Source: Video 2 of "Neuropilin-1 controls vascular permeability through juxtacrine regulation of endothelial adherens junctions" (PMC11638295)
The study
The authors ask how neuropilin-1 (NRP1), a co-receptor for the growth factor VEGFA, affects VEGFA-induced vascular permeability in different mouse tissues, using mice lacking NRP1 in endothelial cells only or globally.

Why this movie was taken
It shows the endothelial-specific knockout (Nrp1fl/fl; Cdh5CreERT2, tamoxifen-treated, called Nrp1 iECKO); Video 1 is the Cre-negative littermate control. Ear dermis of a living, anaesthetised mouse is filmed by single-photon microscopy. 2000 kDa FITC-dextran, injected into the tail vein, circulates in the blood and is shown in pseudocolour (black/blue through purple and red to yellow/white, presumably low to high signal). About 0.1 µl VEGFA164 (100 ng/µl) is injected into the dermis through a fine capillary needle. Single panel, 277 frames; no clock or scale bar is visible in the frames supplied, and frame interval and injection frame are not stated.

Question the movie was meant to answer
How does the distribution of circulating dextran inside and outside the vessels behave around intradermal VEGFA injection when endothelial cells lack NRP1?

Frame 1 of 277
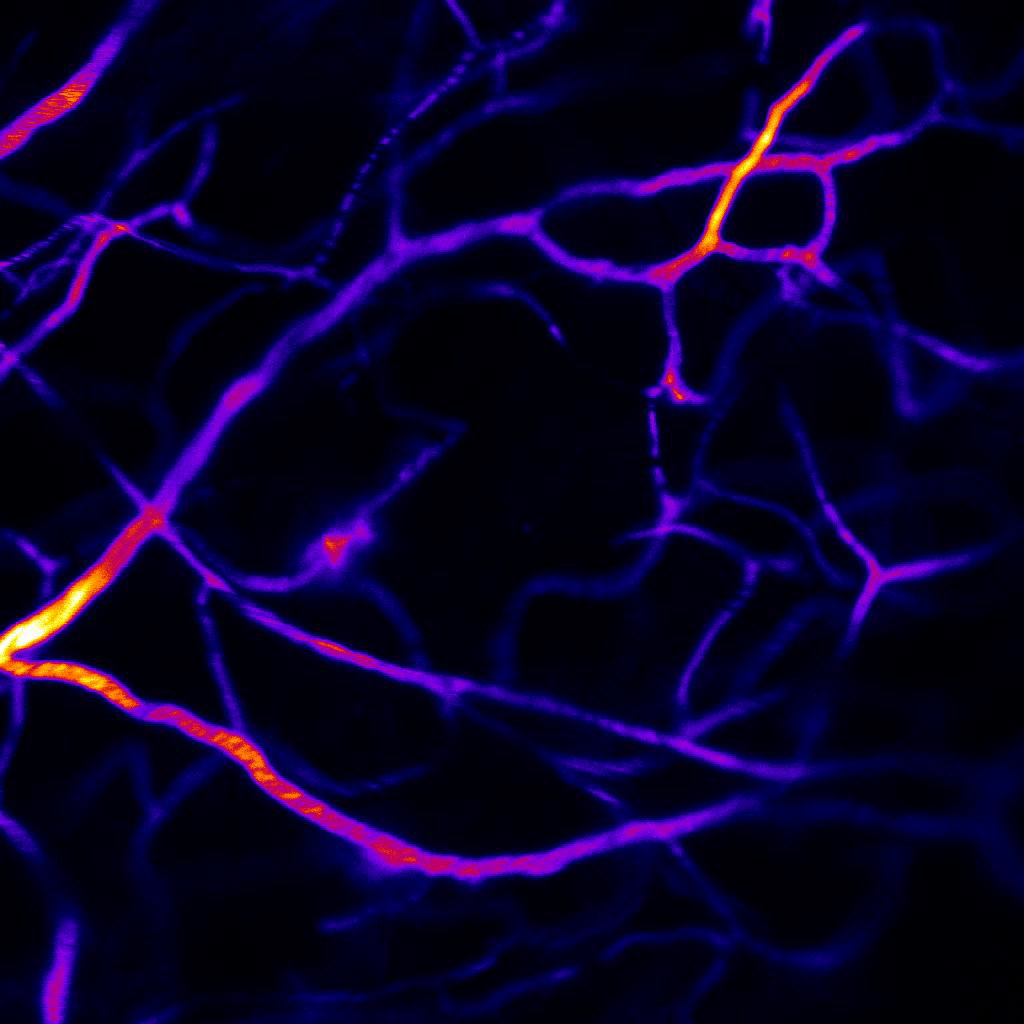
The ear dermis is fed by arterioles that branch into capillaries and drain through venules, all lined by a single endothelial layer whose junctions hold plasma macromolecules in the blood. Dextran of 2000 kDa normally crosses that lining very little, so tracer appearing in the tissue would report sizeable openings in the barrier. In other work, VEGFA acts through VEGFR2 to loosen VE-cadherin junctions, mainly in venules and nearby capillaries. NRP1 binds VEGFA and can shape VEGFR2 signalling from the same endothelial cell or from neighbouring perivascular cells. Here only the endothelium should lack NRP1, so the VEGFA injection asks whether the barrier still opens, and how much, without it.

At this moment the barrier looks largely intact: dextran fills a continuous branching network while the tissue between vessels stays dark. Blood is probably flowing, since dark gaps break the dextran in narrow capillaries, as expected of blood cells passing in single file and excluding the tracer, and oblique striping in wider vessels fits cells moving during the scan. Brightness differences mostly reflect vessel calibre and depth. One capillary segment has a bright, hazy-edged swelling, either a slight pre-existing leak or an out-of-focus bend. No needle or injection effect is evident, so this is probably baseline.

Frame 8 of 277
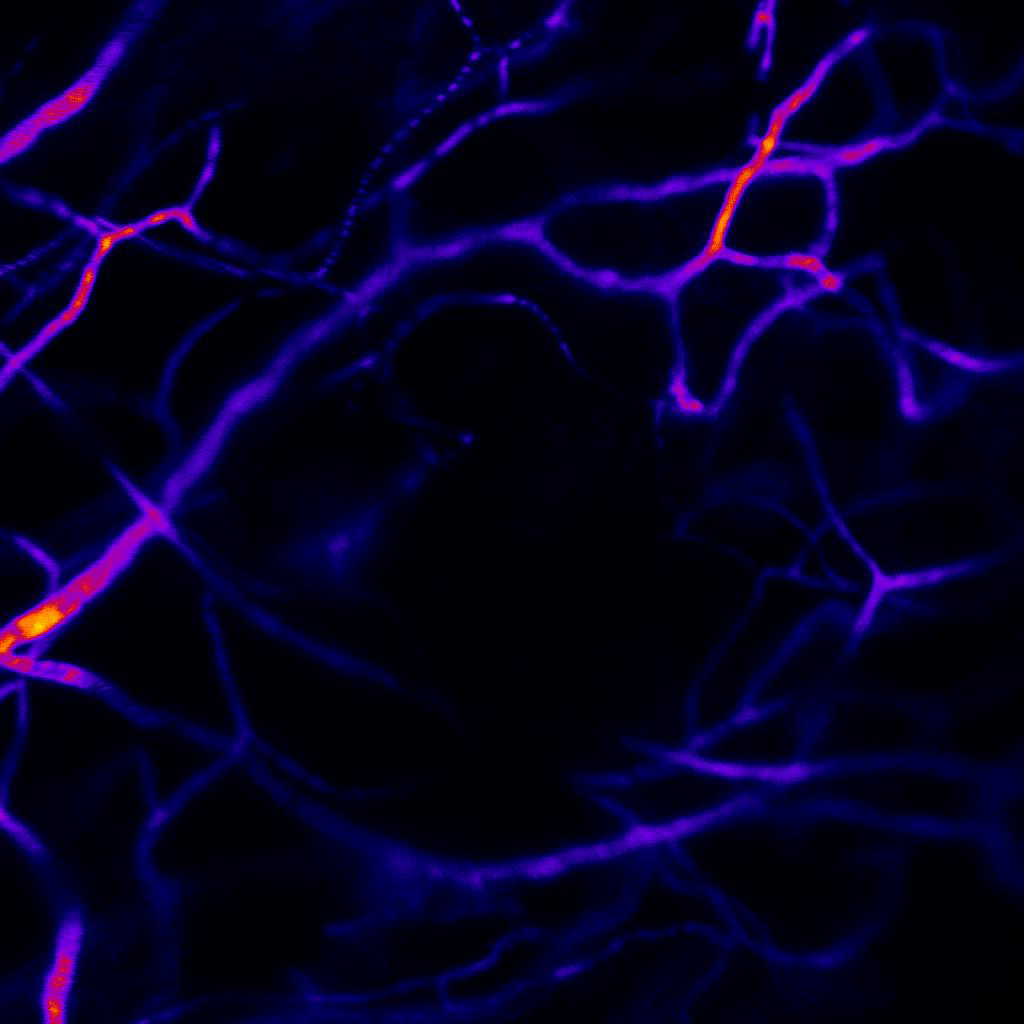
The dermis is being deformed, probably by the needle entering or by the first of the injected fluid, while the endothelial barrier gives no sign of opening. The vessels hold steady at first. Then dextran signal disappears from deep, faint capillaries near the centre, and within two more frames the loss spreads to the long vessels crossing below them. Vessels nearer the edge remain filled, and some capillaries there shift slightly and look sharper or brighter. That combination fits tissue being pushed and tilted, carrying central vessels out of focus. Pressure squeezing blood from them could contribute, and the needle may also block light; these frames cannot separate the three.

Leak would add dextran between vessels, but the central tissue darkens instead. The hazy capillary swelling kept its shape before fading with its neighbours, so its dimming does not show clearance. Whether VEGFA has been delivered yet is unclear, and a response hidden inside the dark zone could be missed.

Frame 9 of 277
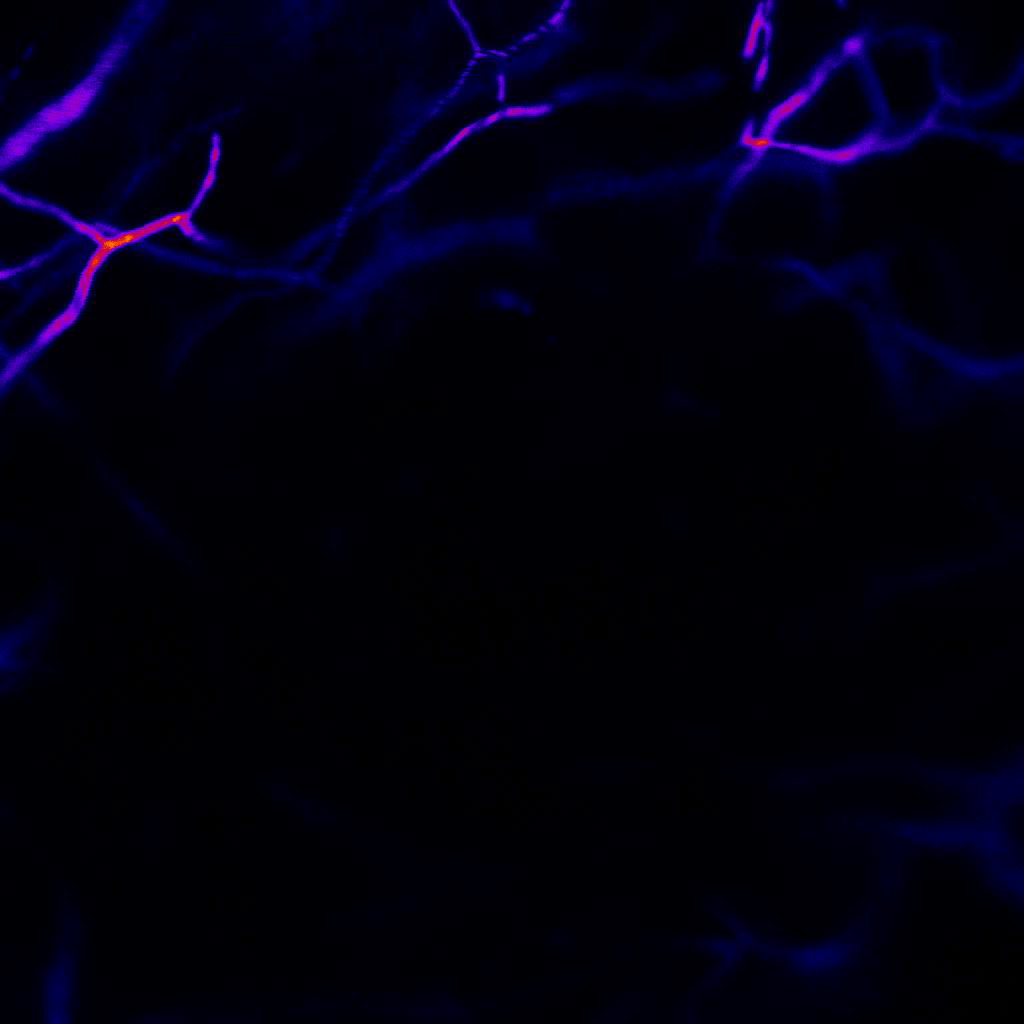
The dermis is displaced much more strongly within a single frame, and the dark zone now takes in most of the field. This is too abrupt and widespread for a change in the endothelial barrier, and mechanical force from the needle or injected fluid remains the likely cause. The large vessel crossing the left side loses its bright lumen, but its upper stretch persists as a dim, broad haze. The loops on the upper right blur in the same way while adjoining segments sharpen. That pattern favours tissue tilting out of the focal plane over vessels simply emptying, although local compression could still add to the loss where no signal remains.

Capillaries along the upper edge still carry dextran, some broken by dark gaps that fit passing blood cells, so loss of circulating tracer does not explain the darkening. No dextran cloud appears around these visible vessels. Barrier behaviour in the dark area cannot be judged, and VEGFA delivery remains unconfirmed.

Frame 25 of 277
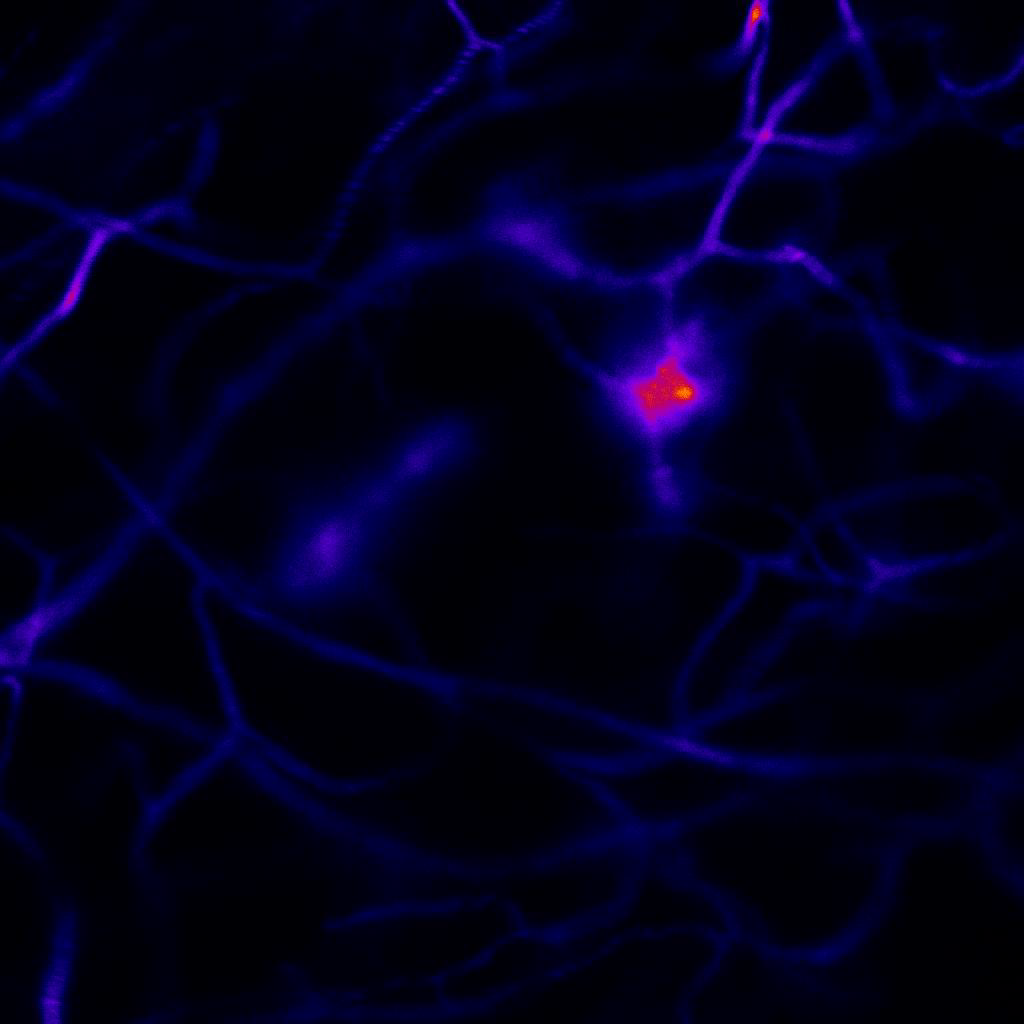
The endothelial barrier now appears to be opening at a few discrete sites, even though these cells should lack NRP1. The central vessels reappear dextran-filled by frame 12, so the earlier darkening was reversible, fitting displacement or transient compression. They return dimmer than before, probably through changed focus and perhaps a lower detector setting.

A faint haze is already present on a small branch below the capillary loop. Between frames 12 and 19, with the tissue nearly still, it brightens by about half, while a second, elongated haze in the central dermis roughly doubles. Both then look much stronger as the tissue shifts into better focus, and the branch's core outshines the vessel feeding it, which argues for tracer accumulating in tissue. A third haze spreads late from the junction at the loop's end.

Most other vessels keep clear borders, so the leak is focal. VEGFA loosening junctions at susceptible segments, with VEGFR2 signalling without endothelial NRP1, is the probable cause. However, needle or pressure injury could also tear vessels, and incomplete deletion is possible. Striped capillaries suggest blood still flows, supplying more dextran.

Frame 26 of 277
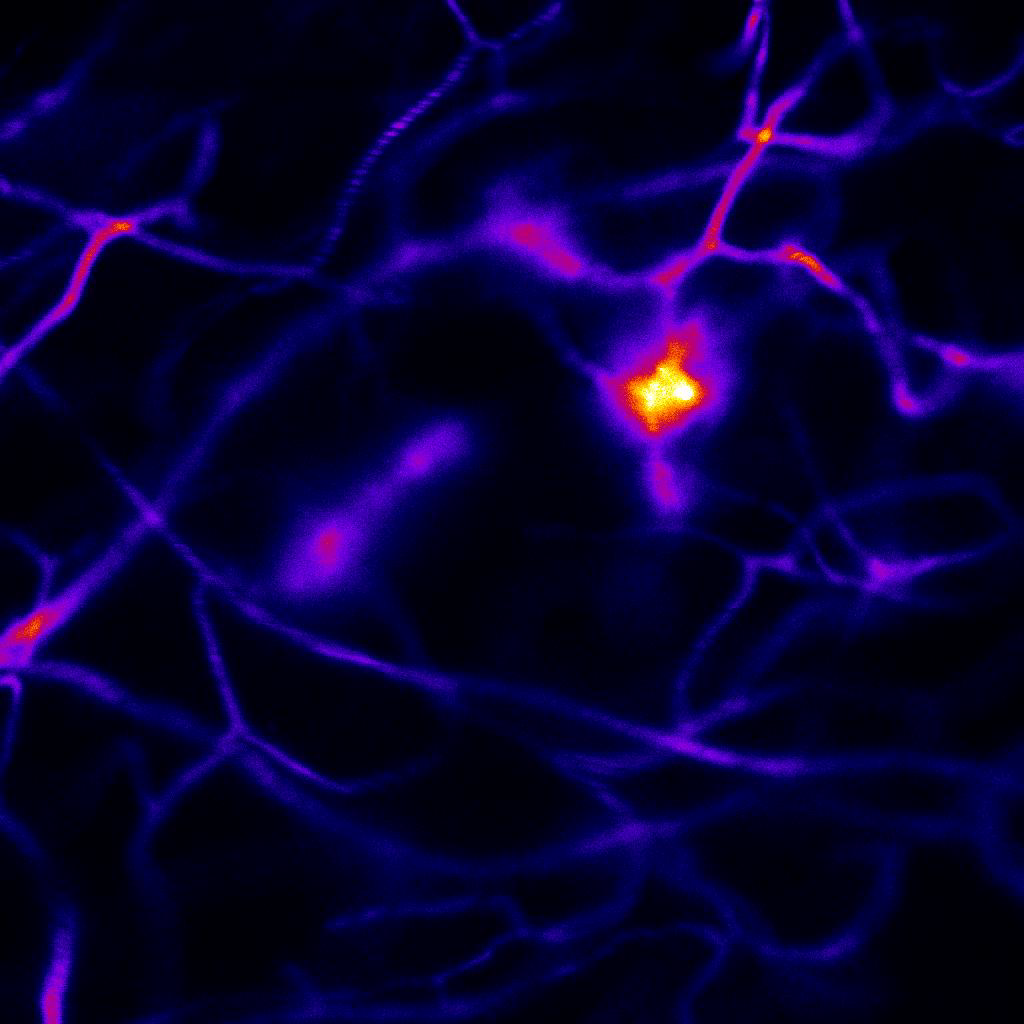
The endothelial barrier probably did not open further in this single step. Dextran signal rises about 2.2-fold almost everywhere at once: in the leak clouds, but also in distant capillaries and larger vessels whose borders stay sharp. A permeability response would raise tracer near leaky segments without brightening intact vessels across the dermis. The rise also begins abruptly partway through the scan: the strip of tissue at the upper edge, scanned first, keeps its old brightness, while everything scanned afterwards is brighter by nearly the same factor. That marks a change in detector gain or illumination during the frame, and neither a fresh dose of circulating dextran nor a gap in filming would do this. Small differences inside the unchanged strip fit passing plasma gaps or slight focus shifts.

The leak sites are the same as before: the core on the small branch, the elongated central haze and the haze on the loop's end. Their outlines barely expand, so the apparently larger halos mostly reveal dextran that had already escaped. Intensities before and after this step should not be compared directly as leak rates.

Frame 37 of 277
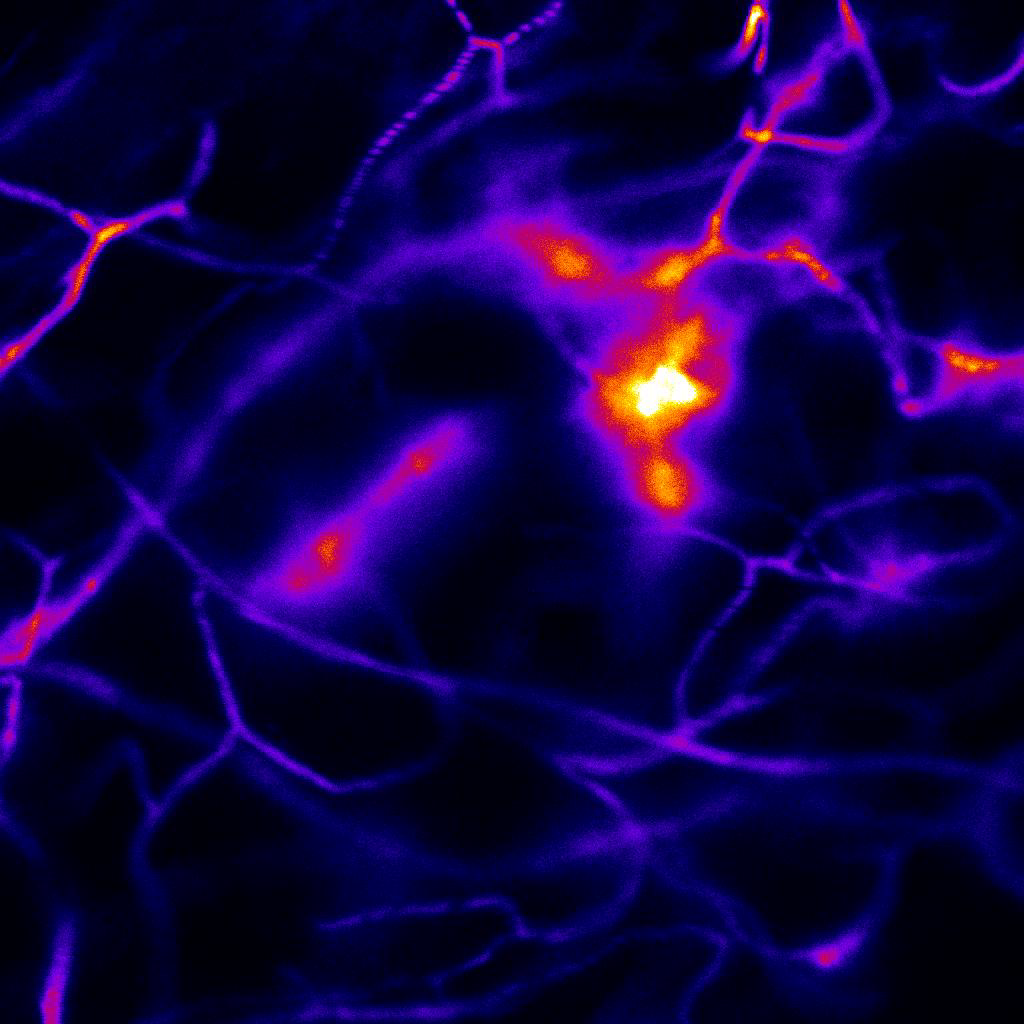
The barrier openings are still leaking, and escaped dextran is now building up faster than it disperses. The core on the small branch gains a broad halo, the segment below it swells into a bright lobe, and haze spreading from the loop above merges with it into one continuous cloud. Vessels in the lower dermis change little, so this is not another global brightness jump like the last step. Tracer of this size diffuses slowly, so its pooling beside the source is expected, and plasma flowing out through the gaps probably helps carry it outward.

Focus shifts back and forth, briefly sharpening capillaries that enter the core, with beaded dextran suggesting blood cells still pass. Part of the lobe is therefore vessel lumen. The elongated central haze fluctuates with focus and broadens modestly. Faint haze also appears beside a vessel at the right margin, possibly a new leak.

Continued leakage without endothelial NRP1 fits VEGFA acting through VEGFR2, but persistent needle or pressure damage would look similar.

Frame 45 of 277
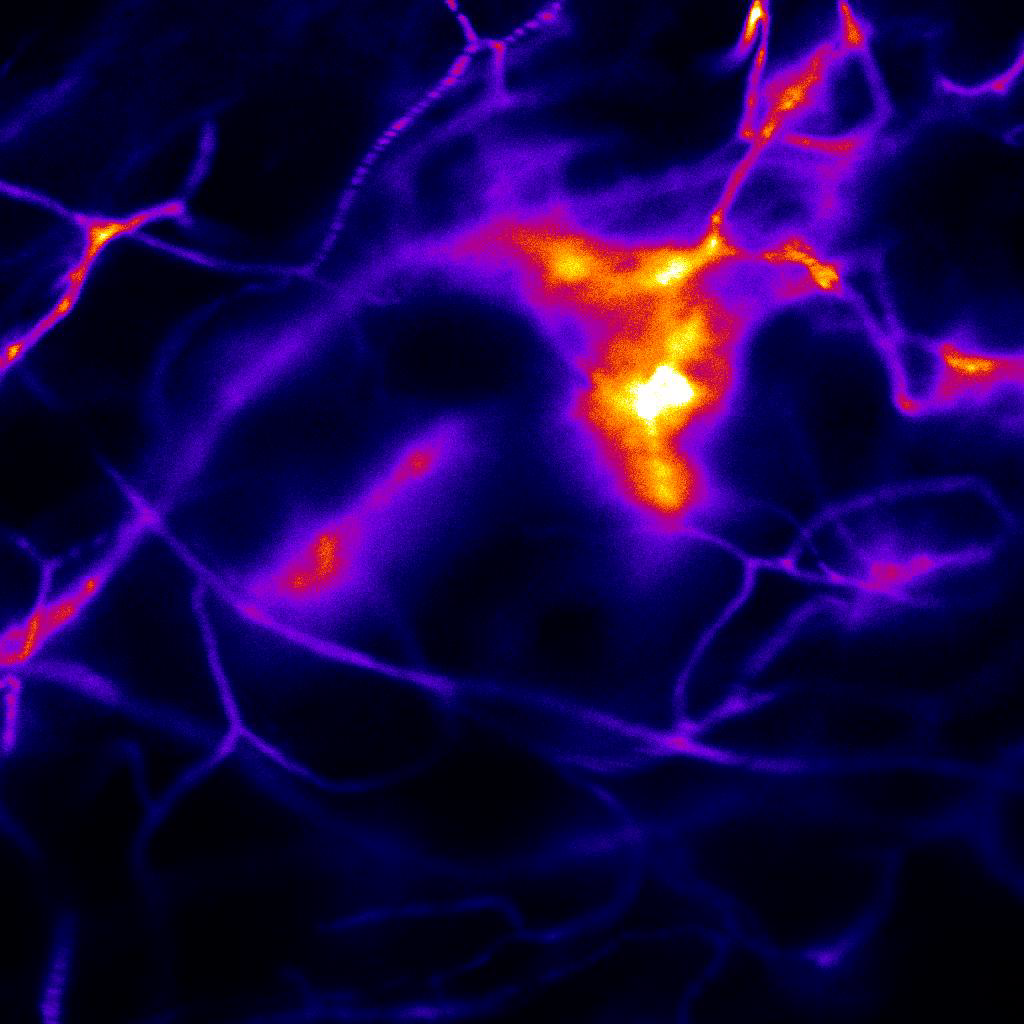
Plasma is still escaping through the existing openings, and the tissue around them is filling with dextran faster than it can disperse. Signal climbs steadily from frame to frame in the spaces between the core, the lobe below it and the haze under the loop's end, so they now form one bright wedge. The tissue enclosed by the capillary loop above also gains haze. The core is already at the top of the display range, so any further rise there is hidden. Intact vessels outside the leak stay nearly level until the last frame, so the climb is not a gain effect. In that last frame the lower third of the dermis abruptly loses half its signal below a single scan line, which is an imaging change and not a change in flow.

The wedge's flanks curve around rounded dark areas. Dense matrix probably slows this large tracer, and the dark areas may be hair follicles or glands that exclude it.

The elongated central haze rises only slightly, and the suspected leak at the right margin remains uncertain. Leakage is still centred on a few sites, with no sign of resealing. Its persistence does not distinguish VEGFA-opened junctions from torn vessels.

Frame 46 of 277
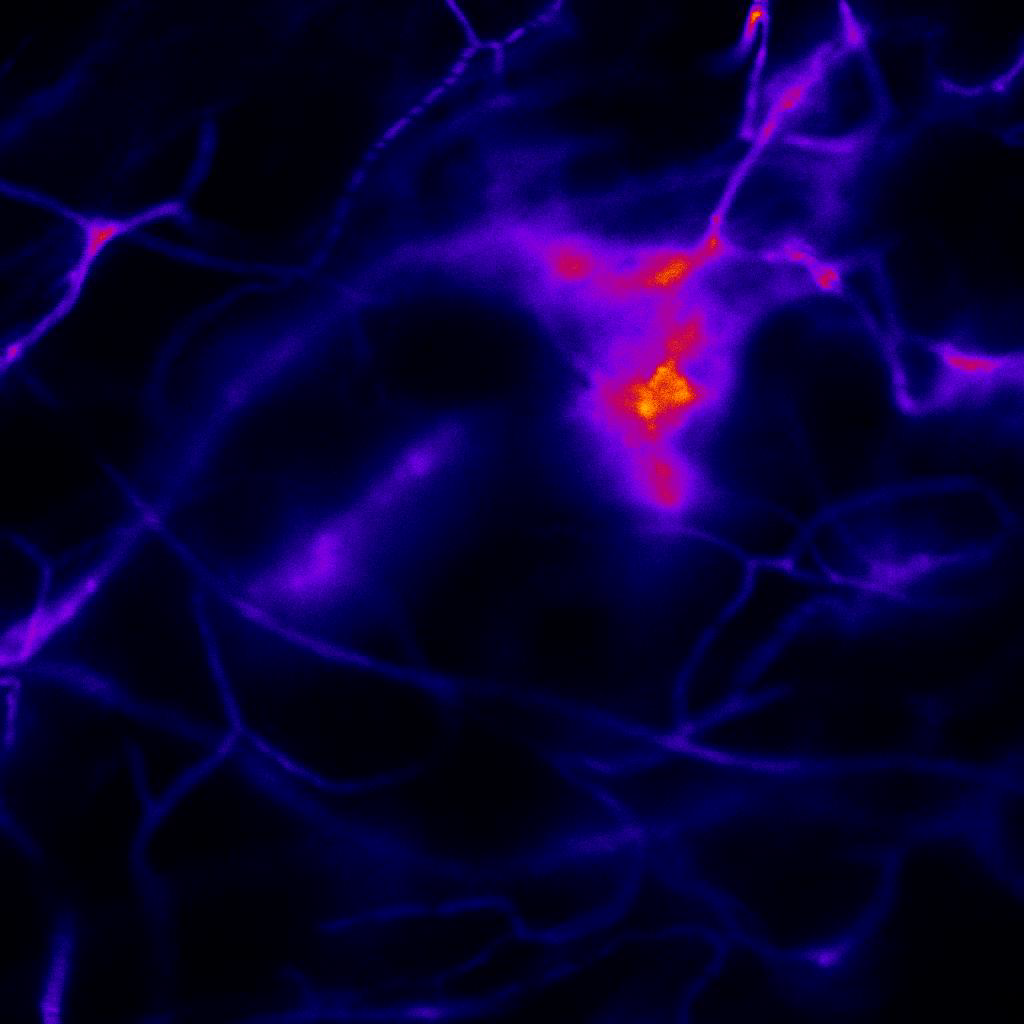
The barrier openings neither visibly resealed nor cleared their dextran in this single step. Signal halves together in the leak wedge, the elongated central haze and the sharp-edged, intact capillaries above them, while outlines stay put. Escaped 2000 kDa tracer could not leave the tissue that fast, and the smoother image points to lowered detector gain or illumination, reversing the earlier step up. The lower third of the dermis hardly changes now because it had already dropped by the same factor in the previous frame: the setting switched partway through that scan.

With saturation removed, the core on the small branch proves uneven, with bright patches around a slightly dimmer centre. Dextran may be trapped in matrix pockets or partly held within a curled vessel. The core remains brighter than the loop's end, so accumulation is still greatest there. Leak rates cannot be compared across this step.

